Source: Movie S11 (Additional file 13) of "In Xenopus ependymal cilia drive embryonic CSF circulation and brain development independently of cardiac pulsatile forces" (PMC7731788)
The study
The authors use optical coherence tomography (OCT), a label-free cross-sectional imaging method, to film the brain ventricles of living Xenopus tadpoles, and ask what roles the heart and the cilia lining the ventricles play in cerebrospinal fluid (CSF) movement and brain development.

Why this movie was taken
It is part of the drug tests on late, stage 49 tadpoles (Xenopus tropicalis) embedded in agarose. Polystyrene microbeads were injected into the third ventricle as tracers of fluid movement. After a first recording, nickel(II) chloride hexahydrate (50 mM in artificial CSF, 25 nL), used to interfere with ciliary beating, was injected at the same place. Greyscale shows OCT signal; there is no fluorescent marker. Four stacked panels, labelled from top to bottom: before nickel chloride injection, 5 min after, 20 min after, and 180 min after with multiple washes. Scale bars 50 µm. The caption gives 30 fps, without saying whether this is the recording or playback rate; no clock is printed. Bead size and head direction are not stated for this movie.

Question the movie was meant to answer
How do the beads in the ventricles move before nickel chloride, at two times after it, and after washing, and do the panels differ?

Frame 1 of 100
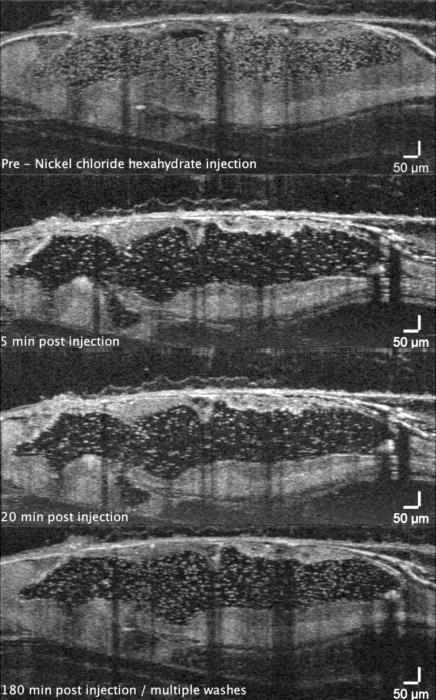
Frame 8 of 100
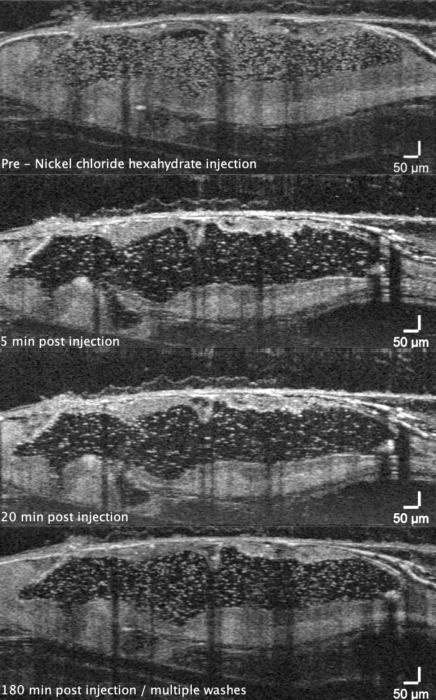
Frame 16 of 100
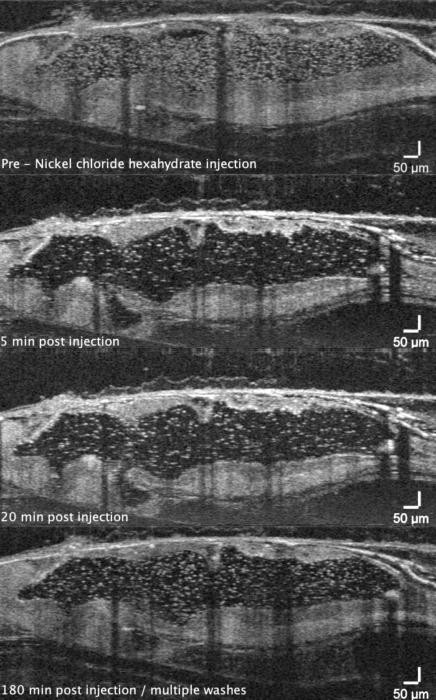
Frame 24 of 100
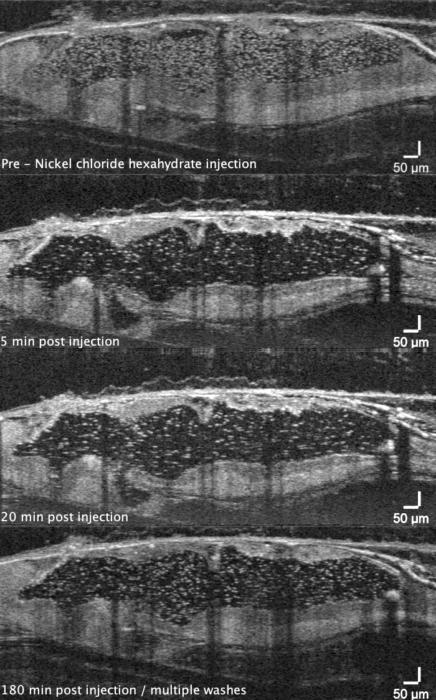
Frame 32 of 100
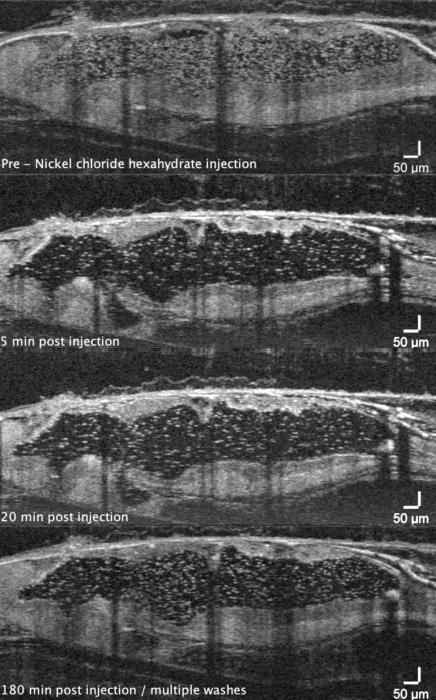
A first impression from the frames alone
After washing, the midbrain loop recovers while the fourth ventricle stays slow or slows further. Seen: the washed midbrain loop runs at about 2 µm per frame on the roof and 2.6 to 3.2 on the floor, near its speed before nickel. The washed fourth ventricle typically moves at only about 0.4 to 0.5, no faster and possibly slower than the roughly 0.8 under nickel. Adjacent connected chambers therefore changed in opposite directions. Inference: each loop is driven mainly by its own ependyma, because a fast midbrain loop does not drag the hindbrain fluid up to speed. Delayed nickel could have been carried caudally, hindbrain cilia could recover later, or the section could miss the fast hindbrain stream. A simple uniform washout predicts none of this.

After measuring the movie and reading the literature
After washing, midbrain fluid recovers while hindbrain lags
In the one tadpole filmed with nickel, the midbrain fluid loop was back near its old speed three hours later while the connected hindbrain stayed at about a fifth of its own; one tadpole given vanadate ended with the same imbalance, but there the hindbrain did speed up and the imbalance was already present under the drug.

The deciding tests are missing: no ciliary beat was recorded after washing, each time point is one section, drug was not imaged, and there is one animal per drug. What follows is about flow.

In 1 of 1 nickel animals the normal order of speeds reverses. Before nickel, beads move at a median 1.9 µm per frame in the midbrain and 3.4 in the hindbrain. Nickel slows both about fourfold and keeps their ratio near 0.55. After washing the midbrain is at 1.67, about 88% of its start, and the hindbrain at 0.63, about 19%; the ratio is 2.6. Bead tracking and autocorrelation agree on this contrast, and frame rate cannot change the ratio.

The claim that the hindbrain slows further is not secured. PIV gives 0.81 and 0.88 under nickel and 0.63 washed, but tracking gives 0.79, 0.78 and 0.70 with overlapping intervals. The fall lies mainly in a caudal floor jet, which halves, and along the roof, while the rostral floor speeds up. The washed section also differs from the nickel sections, though it is fairly like the pre-nickel one.

The vanadate movie supports only part. Its washed end state is alike, midbrain 74% and hindbrain 28% of start. But its hindbrain rises, both chambers gain about threefold on washing, and the imbalance was already there under the drug. It therefore points to unequal sensitivity as much as unequal recovery.

I favour local ciliary drive with hindbrain drive still impaired, at about 0.55. A narrower reading, that multiciliated roof cells recover last, fits the rostral hindbrain of both animals. It is weakened because the midbrain shows the same floor advantage without such a roof, the nickel caudal floor also fails to recover, and the vanadate caudal roof shows no loss by PIV. I give it 0.2.

That neighbouring chambers have separable drive is known: crb2 mutants lose midbrain flow and keep fourth-ventricle flow, and a zebrafish model predicts compartments. The source paper says only that flow recovered, partially; its only nickel figure found, 3e, has no wash, and its vanadate heat maps show the imbalance unremarked. Searches found no report of chamber-specific recovery after these drugs. What is left as new is small: a reversed midbrain-to-hindbrain order after washing, in one nickel and one vanadate animal.

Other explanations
1. Section shift: about 0.2 as main cause of the lag, about 0.5 as cause of the apparent further slowing. For: nickel panels match each other at 0.96 but the washed panel at only 0.25 and 0.10 (some searches hit the range limit, so lower bounds), so the nickel-to-wash step compares different sections. Against, for the lag: pre and washed nickel panels match at 0.73, and the vanadate end state is alike.
2. Drug carried or retained caudally: about 0.25, overlaps with the best explanation. For: the nickel caudal floor jet was spared at 5-20 min and has halved at 180. Against: drug was not imaged; the vanadate hindbrain was slowest from 5 min.
3. Hindbrain more sensitive or injured (tissue, choroid): about 0.2, overlapping. For: vanadate imbalance appears under drug; roof tissue looks bright in the 5 and 20 min nickel panels. Against: under nickel both chambers slowed alike (ratio 0.53-0.57).
4. Different frame rates between panels: cannot alter the within-panel ratio; excluded for the ratio.
5. Tracking or masking artefact, repeated frames: excluded for the main contrast by PIV, bead tracking, autocorrelation and frame differences.

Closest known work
Nearest opened: PMC6470164 (passages), same species and OCT approach. Five independently polarised flow fields; crb2 mutants lose FF1-3, including midbrain flow, while fourth-ventricle flow (FF4-5) stays normal. Same: adjacent chambers have separable flow. Differs: genetic, opposite direction, aqueduct stenosis present, no drug or wash. What is left as new: after a ciliary inhibitor and washing, the normally faster hindbrain ends slower than the midbrain (1 nickel, 1 vanadate animal).
PMC12344991 (passages): zebrafish model; cilia compartmentalise flow; removing dorsal cilia drops peak speed from 27.9 to 7.9 µm/s, other regions hardly matter. No recovery tested.
PMC3848805 (passages): regional mono- and multiciliated ependyma in Xenopus, with multiciliated hindbrain roof.
PMC3350447 (passages): bead flow in Xenopus larvae; no nickel wash seen in the passages.
PMC3555704 (abstract only): rat ependymal cilia recover one hour after anaesthetic; no chamber comparison.
Seven searches found no chamber-specific recovery after nickel or vanadate.

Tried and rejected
Measurements against a cilia-type (roof against floor) reading, all a check: the midbrain, described as mainly monociliated, also recovers better on its floor (nickel 2.42 to 3.48, roof 1.45 to 1.04; vanadate floor 3.09 to 2.98, roof 0.80 to 0.43). The nickel caudal hindbrain floor, monociliated, returns to only 22% (4.16 to 0.93). The vanadate caudal roof reads 0.29 before and 0.49 washed, so no loss by that measure, although single-lag matching shows 1-2 px/frame there before and none washed. The earlier version of this report leaned on that reading; it is now lowered.
Further slowing as a general effect: rejected (tracking overlap; vanadate rise). Vanadate as proof of unequal recovery: rejected, both chambers gain about threefold. S3 as independent control: rejected. Repeated frames and frame-rate differences: rejected for the ratio. Mask selection: caudal jet halving persists without the mask. The coarse unmasked mid-depth bands mostly read zero in all drug panels, so they do not separate the panels.

